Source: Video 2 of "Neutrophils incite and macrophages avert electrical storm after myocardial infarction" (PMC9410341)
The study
The authors tie off a coronary artery in mice and test what neutrophils and macrophages do to the rhythm of the ventricles in the first day afterwards.

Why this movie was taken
It belongs to the imaging of neutrophils and heart muscle calcium in the same tissue. Hearts from Myh6-GCaMP8 mice, in which cardiomyocytes carry a calcium sensor (green, brighter when cytosolic calcium rises), were removed about 3 h after infarction, perfused on a Langendorff setup and paced at 8 Hz. Neutrophils were labelled by anti-Ly6G-AF647 injected before infarction (magenta, by inference; the file has no colour key). Confocal imaging was ECG-gated so that each frame covers the same portion of the cardiac cycle, and focused on the infarct border zone. Single panel; 200 frames, about 0.5 s apart by the printed clock, about 101 s in all. Scale bar 50 µm. The caption gives no details, so the exact region is not confirmed.

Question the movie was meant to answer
How does the calcium signal of individual cardiomyocytes behave over successive gated frames, and where are the neutrophils relative to those cells?

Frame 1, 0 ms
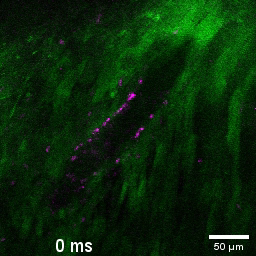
This is ventricular muscle, probably at the infarct border: elongated cardiomyocytes packed in parallel and electrically coupled through gap junctions. In a healthy myocyte, each action potential admits calcium through L-type channels, which triggers a larger release from the sarcoplasmic reticulum. SERCA and the sodium-calcium exchanger then clear it, so the cell relaxes. Ischaemia impairs this cycling, and the study asks whether recruited neutrophils worsen it.

At 8 Hz a beat lasts 125 ms, so successive frames are about four beats apart. Because gating samples the same part of the cycle, a regularly cycling cell should look the same each time; a change in one cell would suggest irregular release or removal, if focus holds.

Here the GCaMP8 signal is uneven, strong in one group of fibres and weak in many neighbours. One frame cannot separate higher calcium from differences in sensor level, depth or cell viability. Ly6G-labelled neutrophils line both sides of a dark channel roughly 40 µm wide, with a few scattered among the myocytes. The channel is probably a vessel, perhaps a vein, cleared of blood by perfusion, with neutrophils still adhering to its wall; a cleft between muscle bundles remains possible.

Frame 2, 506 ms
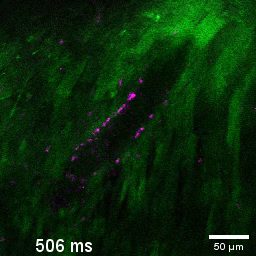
The cardiomyocytes return to almost the same calcium level at this gated phase about four beats later. The strongly fluorescent fibres beside the upper end of the channel stay bright and their dim neighbours stay dim, with no differences beyond frame noise. The unevenness is therefore not a brief release in a few cells. It could reflect lasting differences in calcium, sensor level, depth or viability. The fibres also come back to nearly the same position, so the tissue is in a similar mechanical state each time.

This stability does not prove healthy cycling. A silent cell would also look constant, and alternans, in which large and small transients alternate, could be missed because four-beat sampling keeps landing on the same member of each pair.

The Ly6G-labelled neutrophils keep their places along the channel. Since crawling neutrophils typically cover about 10 µm per minute, half a second is too short to tell firm adhesion from slow crawling.

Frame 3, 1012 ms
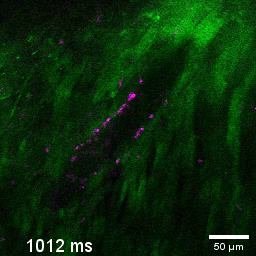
The cardiomyocytes again come back to about the same gated calcium level, so their steady state now holds over three samples, or roughly eight beats. The fibres capping the upper end of the channel remain strongest and the weak fibres on either side remain weak; the slight differences among them are no larger than frame noise. No myocyte shows a release event or calcium wave that outlasts the gate, although short events between samples would be missed.

The neutrophils lining the channel and those scattered among the myocytes hold their positions, and small changes in their outlines are within noise. None has been carried away, which fits cells adhering to a vessel wall or lodged in tissue, but one second is still too short to exclude crawling. The myocytes beside the neutrophil rows behave no differently from those farther away, so there is no visible local effect yet.

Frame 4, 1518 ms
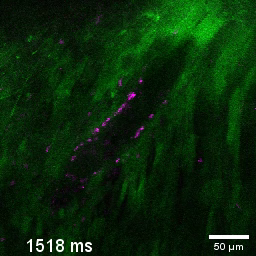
The cardiomyocytes return to the same gated calcium level for a fourth sample, now about twelve beats from the start. The fibres at the upper end of the channel stay strongest, the long fibre bordering a weak strip keeps its moderate signal, and the weak cells stay weak. Slight differences in contrast between neighbouring fibres are no larger than the flicker seen earlier, so no myocyte has clearly gained or lost calcium. Lasting differences between cells, whether in calcium, sensor level, depth or viability, still explain the pattern better than irregular release does.

The neutrophils along both sides of the channel remain in place. A weakly labelled one on the wall facing the densest row appears to shift by about a micrometre and several others by about half that. Crawling at typical speeds would carry a cell only about 0.1 µm in this interval, and the surrounding muscle returns to within about 0.1 µm from sample to sample, so this is probably noise in small, dim cells and not movement of the cells or their wall. Myocytes next to the neutrophils still behave like those farther away.

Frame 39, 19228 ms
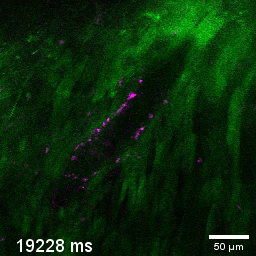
The cardiomyocytes hold the same gated calcium pattern after nearly 18 s, or roughly 140 more beats. The strongest fibres still cap the upper end of the channel, the long fibre beside the weak strip keeps its moderate signal, and the small differences among them come and go between samples. No myocyte shows a lasting rise, as progressive calcium overload would produce, or a lasting loss of signal. On this timescale the muscle looks stable, though brief events in the unsampled beats and alternans remain untested.

The neutrophils now give a firmer answer. Crawling at about 10 µm per minute would have carried them roughly 3 µm, yet most, including the brightest cell in the dense row and those on the opposite wall, stay within about 1 µm. They are probably arrested, perhaps by integrin adhesion if this is a vessel, although very slow crawling is still possible. One exception lies near the channel's lower end, beside the wall facing the dense row: a faint, patchy neutrophil has gained about 70% in Ly6G signal and become more compact, so it is either gathering itself in place or entering the focal plane. Myocytes beside the neutrophils remain as steady as those farther away.

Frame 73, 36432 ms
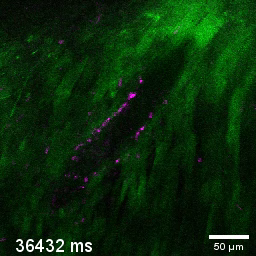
The neutrophils stay anchored along the channel, but a few now reshape or change in signal in place. The cell on the wall facing the densest row has changed from a rounded outline to a narrower, upright one, and it holds that form over several samples, unlike the flicker seen earlier. Its centre has moved only about 1.2 µm in 17 s, less than half of what typical crawling would give. The neutrophil near the channel's lower end has meanwhile become a compact, strongly labelled cell, at more than twice its starting signal, and keeps that level. Living, adherent cells rearranging their actin cortex could do this without travelling, although a slow focus shift could also bring a different slice of each cell into view. Most others, including the brightest cell, keep their places.

The cardiomyocytes have paced through roughly 140 more beats with no lasting change in gated calcium. The fibres to the right of the channel vary slightly in contrast, but this reverses within a couple of samples. Even myocytes next to the reshaping neutrophils show no lasting response, so contact or proximity alone has not visibly disturbed their calcium at this phase of the beat.

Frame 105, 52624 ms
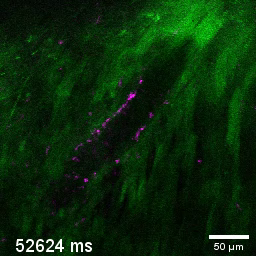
The neutrophils remain arrested along the channel. Typical crawling would have carried them nearly 3 µm in these 16 s and about 9 µm since the start, yet the brightest cell and most others have moved no more than about 1 µm since the last note. The cell facing the dense row has broadened again from its narrow form into a lobed one, held over several samples, while its centre stays put. Its earlier narrowing was therefore not a first step of migration. It is probably an adherent cell extending and retracting its edge, but its neighbour toward the channel's upper end has flattened too, so a small focus or wall shift could contribute.

The cardiomyocytes have paced through roughly 130 more beats and keep the same gated calcium pattern. A fibre to the right of the channel looks narrower only in the latest sample, within ordinary variation. Prolonged neutrophil contact still brings no visible lasting calcium change in adjacent myocytes at this phase.

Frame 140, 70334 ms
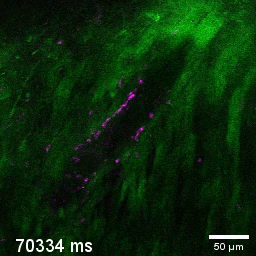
Most neutrophils stay arrested along the channel, but several now change steadily. The weakly labelled cell on the wall facing the dense row, nearer the channel's upper end, has shifted about 2.3 µm toward the adjacent muscle and holds its new place over several samples, while its neighbour and the brightest cell stay within about 1 µm. Over nearly 18 s that is close to typical crawling speed, so it is probably creeping along or into the wall. In the dense row, a compact cell at the lower end has lost about half its signal while the diffuse label beside it strengthens, and a thin labelled strand now nearly fills the gap between the brightest cell and its upper neighbour. Adherent cells spreading along the wall could do both, but so could a slow change in which part of each cell lies in focus. An isolated cell among the myocytes left of the channel has shifted only about 1 µm.

The cardiomyocytes complete roughly 140 more paced beats with the same gated calcium pattern. The fibre that looked narrower has broadened again in most recent samples, confirming reversible variation. No myocyte near the changing cells shows a lasting calcium change.

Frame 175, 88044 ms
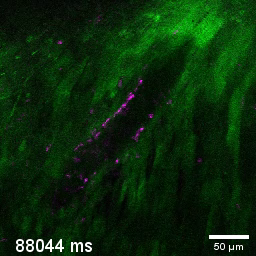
The neutrophils remain mainly arrested. The weakly labelled cell that had begun to creep on the wall facing the dense row has slowed: it moves only about 1 µm further toward the muscle in nearly 18 s, where typical crawling would give about 3 µm, and stays there over the latest samples. It has not moved back, so slow or intermittent creeping is likelier than sustained crawling or a passing wall shift, although lasting focus drift is not excluded. Its neighbour and the brightest cell stay within about 1 µm. An isolated cell among the myocytes left of the channel shifts roughly 2 µm, so slow movement also occurs away from the wall.

The cardiomyocytes hold their gated calcium pattern through about 140 more beats, nearly 700 in all. Those beside arrested or creeping neutrophils still show no lasting change. Any neutrophil effect must therefore be absent here, already established before imaging, or confined to parts of the cycle that gating cannot show.

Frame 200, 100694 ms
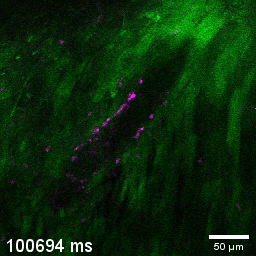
The neutrophils continue their slow changes until about 97.7 s: the weakly labelled cell on the wall facing the dense row edges about 1 µm farther toward the muscle, the isolated cell left of the channel shifts about 1 µm, and most others stay arrested. Then, at about 98.2 s, neutrophils across the field revert within a single half-second sample to the positions and shapes of the first seconds. The weakly labelled cell jumps back nearly 6 µm and the isolated cell about 4 µm another way, the strand between the brightest cell and its upper neighbour vanishes, and the neutrophil near the channel's lower end loses about two thirds of its signal. Crawling leukocytes in the heart cover about 7–10 µm per minute (PMC7010807), so cells did not make this return. The last six samples are probably early ones placed out of order, or the focal plane jumped back; they show no retraction or reversal by the cells.

The cardiomyocytes pace through about 80 more beats to 97.7 s with the same gated pattern. Their signal has drifted only slightly since the start, about 5% down in the uppermost strip and 3% up elsewhere, and this also resets at the jump. Myocytes close to neutrophils match those farther away. The movie thus shows close neutrophil–myocyte proximity with a nearly stable calcium pattern at one phase. It neither demonstrates nor excludes an effect on release, clearance or alternans across the whole beat.

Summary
Paced cardiomyocytes release and clear calcium on every beat, while ischaemia recruits neutrophils that adhere to vessel walls and enter muscle. Gating samples one phase about every four beats. The cardiomyocytes kept the same uneven GCaMP8 pattern throughout, with strong fibres at the channel's upper end and weak neighbours. Ly6G-labelled neutrophils lined both sides of the channel, probably a vessel, and were scattered among myocytes. Most held their places within about 1–2 µm to 97.7 s. A few changed gradually: one near the channel's lower end more than doubled its signal by about 30 s, one facing the dense row shifted nearly 6 µm in all, and from about 50 s a strand formed between the brightest cell and its upper neighbour. The band in the kymograph is a compact cell fading beside strengthening diffuse label; the centre of their combined signal moved only about 3 µm. Neighbouring muscle stayed within about 0.3 µm. At about 98.2 s all of this reset within one sample, which cells cannot do; the last six frames are probably early ones out of order, or a jump in focus.

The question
Partly answered. At this gated phase, individual cardiomyocytes return to nearly the same calcium signal from 0 to 97.7 s. Small rhythmic flickers of a few percent coincide with sub-micrometre tissue motion, and regional drifts stay mostly below 10%; neither picks out a single cell. In contrast, Supplementary Video 1 of the same study shows a myocyte, amid dense neutrophils, whose signal about doubles for two or three gated frames roughly every five seconds, so similar gated imaging can reveal an irregular cell; none appears here. The final frames should not count as independent evidence. Neutrophils lie in rows on both channel walls, directly beside myocytes, with others scattered in the muscle. Myocytes near them match those farther away. The movie cannot show whole transients, and four-beat sampling can hide alternans, to which healed-infarct border zones in rats are prone (PMC6450465). Without a neutrophil-free heart, it cannot show whether neutrophils had already altered calcium handling.

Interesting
First, neighbouring fibres differ persistently in GCaMP8 signal. This could mean raised calcium in some injured cells or inactive neighbours, but depth and sensor level are equally plausible. I am sure of the pattern, not its cause. Ungated line scans with a calcium-insensitive reference and a viability dye would separate these.

Second, a few neutrophils reshape, brighten or creep while most stay put. Adherent cells may be spreading and starting to crawl after arrest, since different cells shift in different directions while muscle stays fixed. My confidence is low to moderate: the muscle signal drifts over the same period, and if the final reset was a return to an earlier focal plane, focus drift would explain much of the change. Z-stacks with an endothelial label, with and without integrin blockade, would test it.

Third, neutrophils concentrate on the channel walls, with weak Ly6G signal inside its lower part. This could be a venule recruiting cells, as neutrophils are known to leave coronary veins after ischaemia-reperfusion (PMC7010807), but a cleft is possible and I have low confidence. Endothelial and venous markers in three dimensions would decide.

